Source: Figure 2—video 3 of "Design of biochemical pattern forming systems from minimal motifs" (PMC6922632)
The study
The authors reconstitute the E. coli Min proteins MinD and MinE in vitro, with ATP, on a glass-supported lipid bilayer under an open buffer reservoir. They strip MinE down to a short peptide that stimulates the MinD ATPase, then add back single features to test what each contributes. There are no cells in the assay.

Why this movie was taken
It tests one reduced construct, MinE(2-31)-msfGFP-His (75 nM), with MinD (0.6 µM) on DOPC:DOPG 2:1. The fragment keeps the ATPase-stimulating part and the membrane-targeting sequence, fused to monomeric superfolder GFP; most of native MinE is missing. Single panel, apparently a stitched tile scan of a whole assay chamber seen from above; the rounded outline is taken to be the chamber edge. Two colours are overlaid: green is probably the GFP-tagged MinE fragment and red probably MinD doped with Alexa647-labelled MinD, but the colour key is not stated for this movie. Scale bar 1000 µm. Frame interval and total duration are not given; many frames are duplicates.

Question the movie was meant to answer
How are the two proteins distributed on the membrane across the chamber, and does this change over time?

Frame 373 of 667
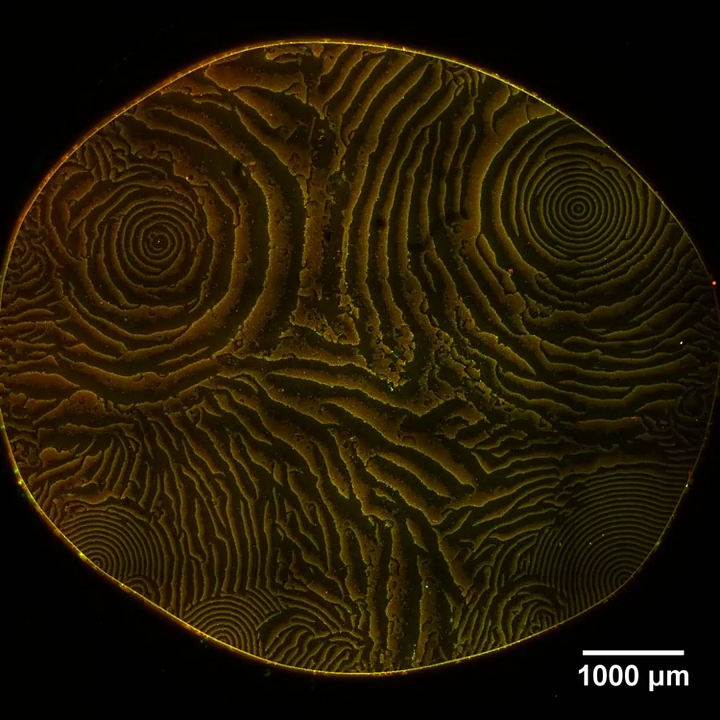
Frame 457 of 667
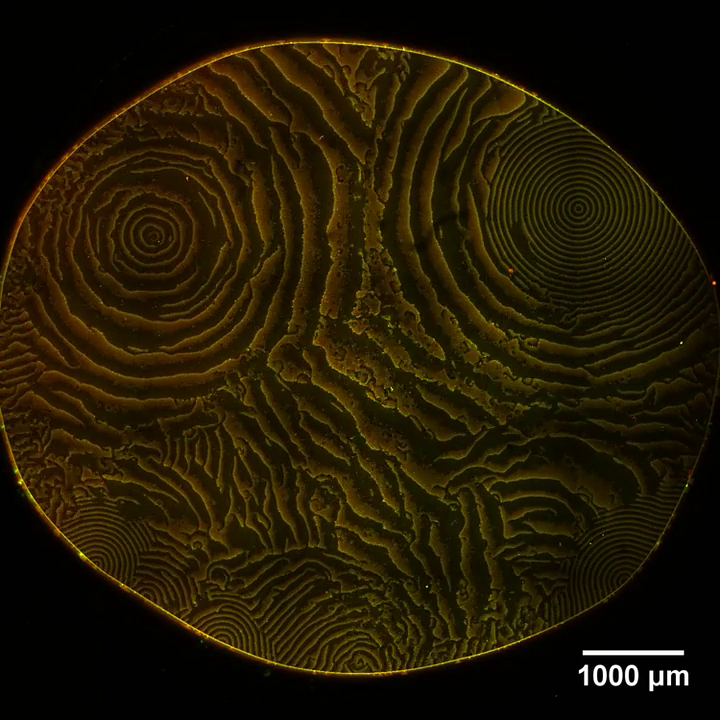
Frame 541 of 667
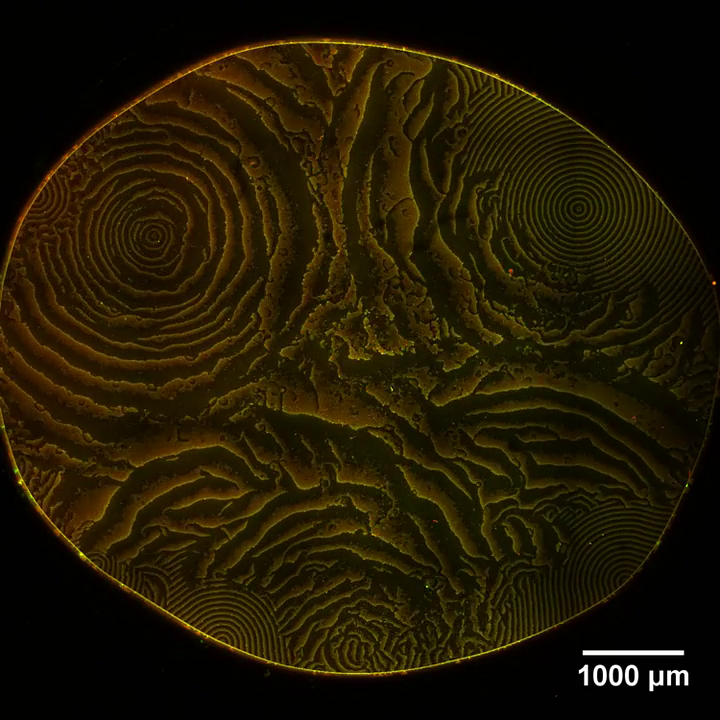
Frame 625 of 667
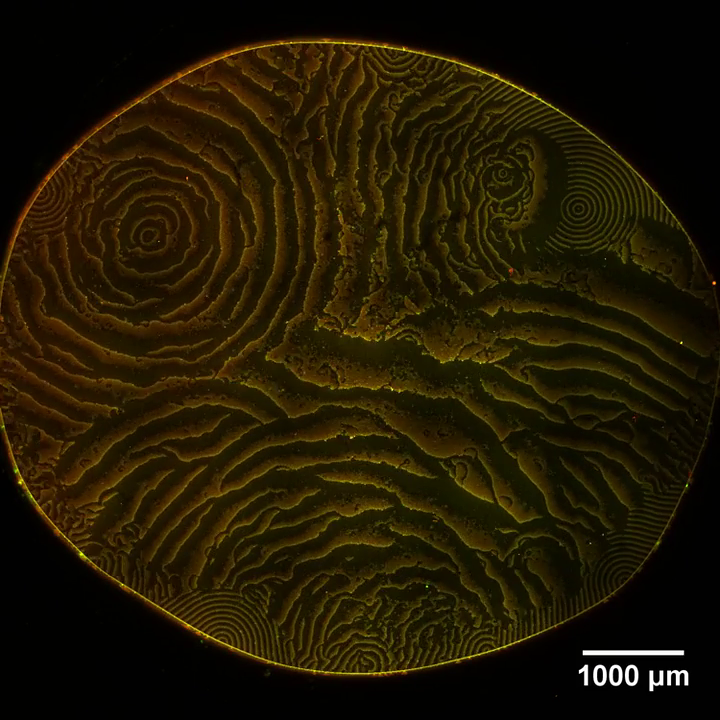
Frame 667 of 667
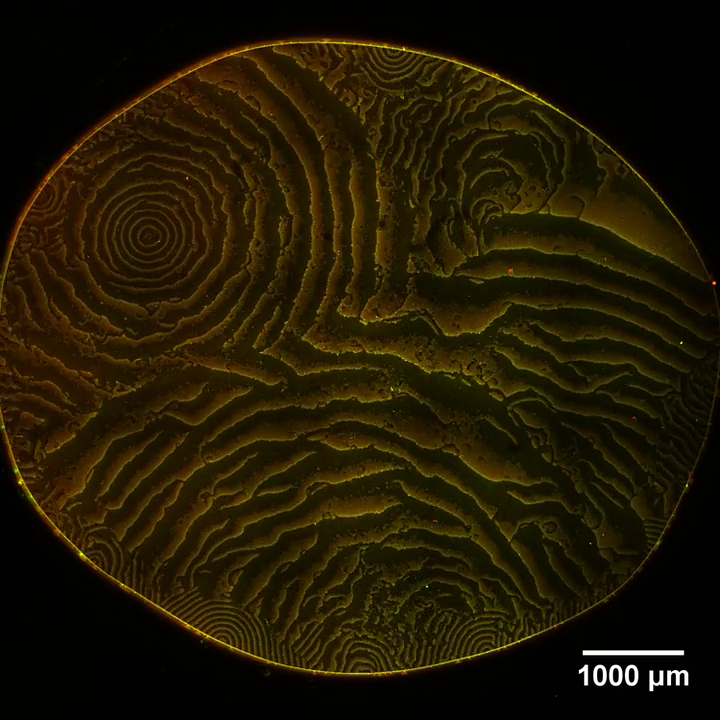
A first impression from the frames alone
A fast, regular source is erased by slower broad waves, the reverse of normal pacemaker competition. Seen: the upper-right core sits in one place with regular rings about 60 µm apart and, by the notes' timing, keeps a period near 6 frames until it is reached. Bands returning only every 15-20 frames cut its rings back, and by frame 667 it is gone. Established: in ordinary excitable or oscillatory media, the faster source normally gains ground because colliding waves annihilate. Inference: a thin wave may carry too little MinD to stop a broad one, so collisions are asymmetric, or the fine-wave state is losing stability to a broad-wave state. The upper-left spiral overrunning a faster ring source (frames 305-373) is a second case.

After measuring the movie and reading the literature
Broad protein waves overrun fast ring sources
In one assay chamber, three of four regions of fine, fast protein rings were largely or wholly overrun by broader waves that arrive less often, and at the best-measured one the rings kept their rhythm until the broad wave reached them; why this happens is untested.

Limits first. This is one chamber without replicates, seen as a compressed two-colour overlay with unknown frame interval. Raw channels, calibrated densities, a repeat and a model run were not available, so the cause is untested. Video 1 is inconclusive and video 2 cannot test the claim.

A source that fires more often is usually expected to gain ground, because colliding waves cancel one for one. Here, 3 of 4 regions of fine, fast rings were overrun by broader waves; the lower-left region survived, after halving earlier.

The upper-right source is the best measured. It sends out rings about 59 µm apart every 5.65-5.86 movie frames from a fixed point. Its territory grows from 0.14 to 2.68 mm2, then falls to 0.01 by frame 659. It did not slow first: the period holds to about frame 631, and rings are strong close to the boundary, though contrast had slipped and some edge rings were weak. The first reader's account needs correcting. One dark gap and one broad band from each side erase the rings, not repeated bands. The 15-16-frame period belongs to the train behind, from below; the left invader is a new chaotic centre whose own period was not measured.

Equal cancellation predicts a border moving away from the ring source. It moves toward it, at roughly 1.5-2.35 px/frame in noisy fits. The lower-right region, at 5.3-5.4 frames, shrinks behind a similar gap and a 15-17-frame train. Only the upper left shows repeated collisions: 6.2-frame rings against a spiral side near 10.5. That border barely moved, slightly toward the faster source, before the ring core was overrun.

Measurements against a general rule: fast rings gained area across the chamber until frame 539, and the lower-right domain shrank and recovered before its final loss. So the outcome depends on local state. A switch between fine-wave and broad-wave states, steered by bulk protein, explains this at least as readily as a blocking gap. The gap turns relatively green at some moments but not throughout, so a fragment-rich refractory zone is only a suggestion.

The source paper's caption already reports coexistence and continual transitions, and Author response image 1 shows this chamber. The nearest other paper opened, PMC9388104, describes interconverting Min patterns in a wedge. What remains new is the measured outcome: which state gave way, with the upper-right source's timing intact at contact.

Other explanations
1) Switch between a fine-wave and a broad-wave state, steered by bulk MinD/MinE redistribution. For: UR growth, plateau and loss, LR shrink and recovery; chaotic centres arise at ring borders; Min patterns interconvert with mass redistribution in a wedge; slight contrast decline before contact. Against: UR core period constant to contact. About 0.45; not exclusive of the best description.
2) Core slowed or stopped first. Against at UR: 5.65-5.86 frames to 631. LR core sampled only in windows up to about 641. About 0.03 for UR.
3) Chamber-wide ageing. For: total fast area 4.69 to 1.69 mm2 over 539-659, and LL halved between 419 and 611. Against: LL rose from 611 to 659 while UR and LR collapsed; brightness flat. About 0.15.
4) The left invader is locally as fast as or faster than the ring source at its own centre. For: fine rings inside it. Against: what reaches the rings is one broad band. Not measured; about 0.2 for the left side, and it does not cover the train from below.
5) Temporal aliasing of ring period or direction. Against: ring sources sit at centres with cusps at borders; channel shift too small to help. About 0.07.
6) Flow or evaporation. Not measured. Against: core fixed, invasion from left and below at once. About 0.07.

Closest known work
PMC6922632 (source, opened; text read to about character 36,000, the rest by keyword): same movie. Same: coexistence and continual transitions. Left as new: which state gives way, period up to contact, border direction, edge speed.
PMC9388104 (opened by keyword), the nearest other paper opened: Min patterns of different type coexist and convert in a wedge through mass redistribution, with a sharp border between types. Differs: imposed height gradient; no contest of fast and slow sources in the passages read.
PMC5473585 (opened by keyword): MinE membrane-targeting mutants and wavelength; no collision or invasion passage found.
PMC7314552 (abstract only): mitotic waves start at regions that oscillate faster, the ordinary expectation.
PMC8175580, PMC9883515 (abstracts only): bulk gradients and bulk flow control Min patterns.
From memory, untested: exceptions to the fast-source rule exist for inward-travelling waves; rings here appear to travel outward.

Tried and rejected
First domain script ran out of memory, rerun in strips. Peak-period maps were coarse. Retreat fits are noisy and LR gives no usable speed. UL periods at first positions were mixed, 8-29 frames, so remeasured along the joining line. My first version counted video 1 as a suggestive repeat; its point spectra contradict the wave counts, so it is now inconclusive. My first version also called UL cusps clearly moving, the gap uniformly green, rings at full amplitude throughout and LL unshrinking; checks do not support those wordings. Searches on slow-beats-fast competition found nothing relevant, and PMC covers wave physics poorly. No tool calls were left at this check, so the left invader's own period could not be measured.

